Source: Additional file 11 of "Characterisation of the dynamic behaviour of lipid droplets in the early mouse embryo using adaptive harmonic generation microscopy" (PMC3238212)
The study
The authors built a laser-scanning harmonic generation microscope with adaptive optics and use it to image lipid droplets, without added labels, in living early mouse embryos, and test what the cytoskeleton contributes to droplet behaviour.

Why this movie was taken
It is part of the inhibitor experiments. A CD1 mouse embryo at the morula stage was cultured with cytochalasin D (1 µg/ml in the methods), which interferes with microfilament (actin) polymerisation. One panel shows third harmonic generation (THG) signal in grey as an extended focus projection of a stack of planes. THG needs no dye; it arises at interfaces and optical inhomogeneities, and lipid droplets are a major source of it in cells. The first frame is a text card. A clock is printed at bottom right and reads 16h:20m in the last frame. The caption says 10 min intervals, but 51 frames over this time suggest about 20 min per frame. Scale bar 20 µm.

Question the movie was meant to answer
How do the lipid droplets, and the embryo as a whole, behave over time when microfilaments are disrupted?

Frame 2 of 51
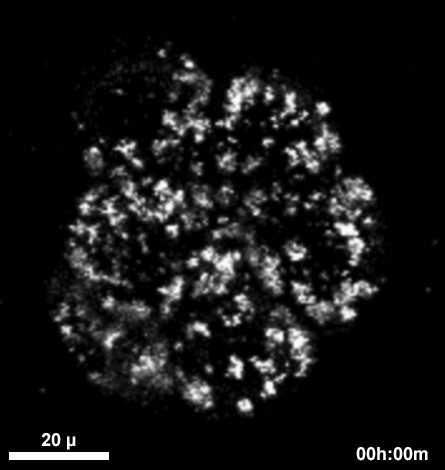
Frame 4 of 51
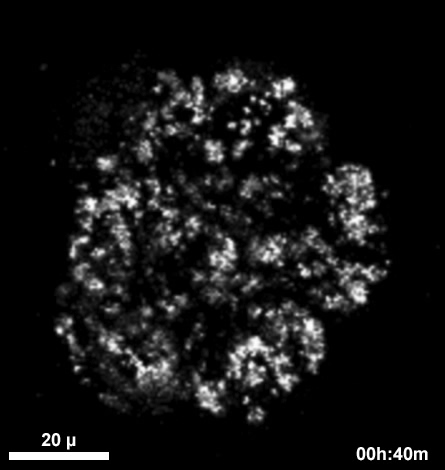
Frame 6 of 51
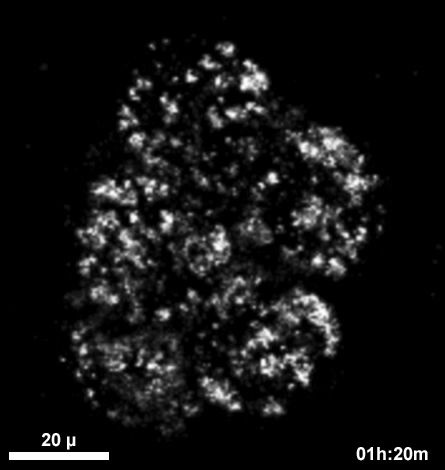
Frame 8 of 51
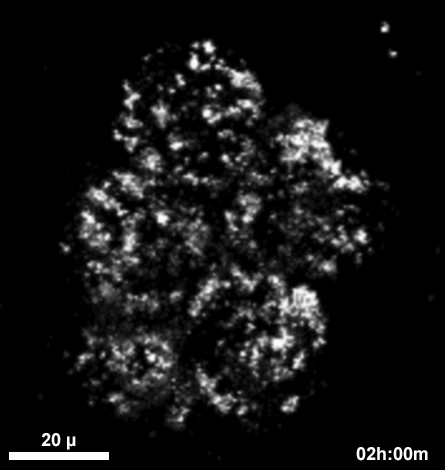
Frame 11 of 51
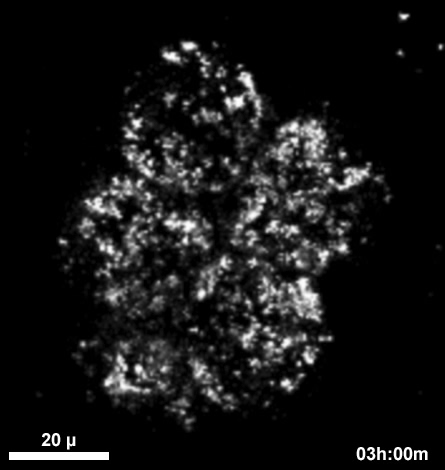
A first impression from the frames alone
Lipid population disperses for about 8 h, then coarsens. Seen: coarse clumps at 0 h (about 100 separate bodies by the earlier count) loosen into about 160-170 finer bodies by 6-8 h, then give way to about 75 brighter, widely spaced bodies by 16 h 20 min. The title card's simple 'aggregate into larger LD' leaves out the first half. Inference: the early clumps may have been held together by a force that microfilament loss releases, such as cortical or cytoplasmic tension, and the later coarsening may be a separate process such as developmental coarsening, contact adhesion or droplet growth. Droplets also coarsen in the untreated embryo of the study, so only the dispersal phase and the delay are candidate drug effects.

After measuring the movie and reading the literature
Lipid bodies get finer first, then coarsen
In one mouse embryo treated with an actin-blocking drug, lipid bodies become more numerous and finer for about eight hours before becoming fewer and larger, a two-step course that the source paper already plots in its Figure 5 but describes only as a delay.

The claim kept is narrow. In 1 of 1 cytochalasin movies, lipid bodies first become more numerous and finer, then fewer and larger. That droplets leave clumps, and that lost actin tension releases them, is not shown: there are no tracks, no pre-drug frames and no washout, and bright grains at 0 h were no more clumped than random placement (void ratio 0.86-1.01).

With a threshold rescaled in every frame, bodies go from 119 at 0 h to 185 at 6 h and 200 at 8 h, then 87 at the end; mean area goes from 4.8 to 2.8 to 5.5 µm². Texture width, which needs no segmentation, agrees: 1.10, 0.89, 1.11 µm. All four embryo halves agree. By 8-9 h the grains are more evenly spaced than chance (0.64-0.70), which fits loosening without proving it. Blur can imitate the early counts but not the fine detail still present in frame 2; a smaller loss of focus is possible.

The untreated embryo lacks the early phase: 171 to 93 bodies over the same 8 h. The nocodazole movie shows no rise in number, 118 to 103 over 6 h, then a fall, and a slight dip in area.

The source paper has this curve. Figure 5G,H, from central sections of four embryos per condition, shows cytochalasin bodies shrinking from about 1.12 to 0.90 µm² by 4 h and rising from 158 to 185 by 6 h before reversing, while DMSO controls coarsen from the start. Sections make depth overlap an insufficient explanation. The authors write 'lag' and 'delay' and do not comment on the reversal. The endpoint panels, enlarged, cannot show it.

Cause stays open. Nocodazole lowers mean size faster in the same figure, which argues against an actin-specific holder. Both drug groups begin coarser than control and the time of drug addition is not given, so recovery from a coarse starting state remains a serious rival (about 25%). My leading reading, about 50% and inferred, is stalled gathering with some loosening, then resumed gathering; no separate late process is required. Human-cell work reports that cytochalasin D makes droplet associations more static, so scattering after actin loss would be the opposite sign, but these data cannot establish it. What would decide: DMSO and treated embryos filmed from before drug addition, in thin sections at short intervals. The finding is real in number and size, and already in print.

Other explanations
1. Starting state, about 25%: both drug groups begin coarser than control (1.12 and 1.05 against 0.90 µm²), so the early fall may be recovery from handling, stage mismatch or an acute drug effect. For: time of drug addition not stated; 30 min cytochalasin B aggregates mitochondria in mouse oocytes. No direct test available.

2. Decompaction geometry, about 12%: cells round and separate, and the same bodies are seen from new angles. For: lobing in the first 2-3 h; outline area changes by about 8%. Against: counts keep rising to 8 h, and the section averages agree.

3. Focus or resolution drift, about 8%: for, blur reproduces the early counts and fine detail is lower in frame 2 than in frame 26; against, frame 2 keeps 3-6 times more fine detail than the blurred copies, and the four-embryo average agrees.

4. New small droplets or true break-up, about 5%: mean signal is not lastingly higher (40.5 at 0 h, 39.0 at 8 h), but THG is not linear in lipid, so not excluded.

Photodamage could contribute to any of these; imaging dose harms later viability, but the imaged untreated embryo does not show the early phase.

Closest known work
Nearest: PMC3238212 (source, opened). Same experiment and same curve, four embryos per condition; only the word differs, delay rather than early reversal. Nothing measured is left as new.

PMC5380971 (opened, passages): human U2OS cells; actomyosin helps clustered droplets separate, and cytochalasin D (one experiment) gives static associations and more large droplets. Same drug and process; opposite early direction, minutes not hours.

PMC4920167 (opened, passages): CARS in live mouse oocytes and embryos; aggregates change with stage and disperse in pyruvate-starved eggs. No cytoskeletal drug in the passages read.

PMC5498032 (opened, passages): zebrafish myosin-1 inhibition makes droplets accumulate at the furrow.

PMC9648687 (opened, passages): cytochalasin B aggregates mitochondria in mouse oocytes; bears on rival 1.

PMC3692517 (search abstract only, not opened): perilipin-1 and droplet cluster dispersion in cell lines.

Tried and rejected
Fixed-grey counts alone gave way to per-frame quantiles because contrast rises late. Blurring frame 26 matched the frame-2 counts but not the spectrum. Pair correlation was too noisy. A void test against random placement, run for this revision, did not support clumping at 0 h but did show more even spacing at 8-9 h; the untreated embryo was already more even than chance at 0 h (0.64-0.75) and became less so, 0.83 at 8 h. The first nocodazole measurement had an unstable mask and was redone with a fixed one. S6 masks were unstable from about frame 38 and S6 is not used as numerical evidence. Literature searches found no earlier report of a cytoskeletal drug dispersing embryo droplets besides the source curve.

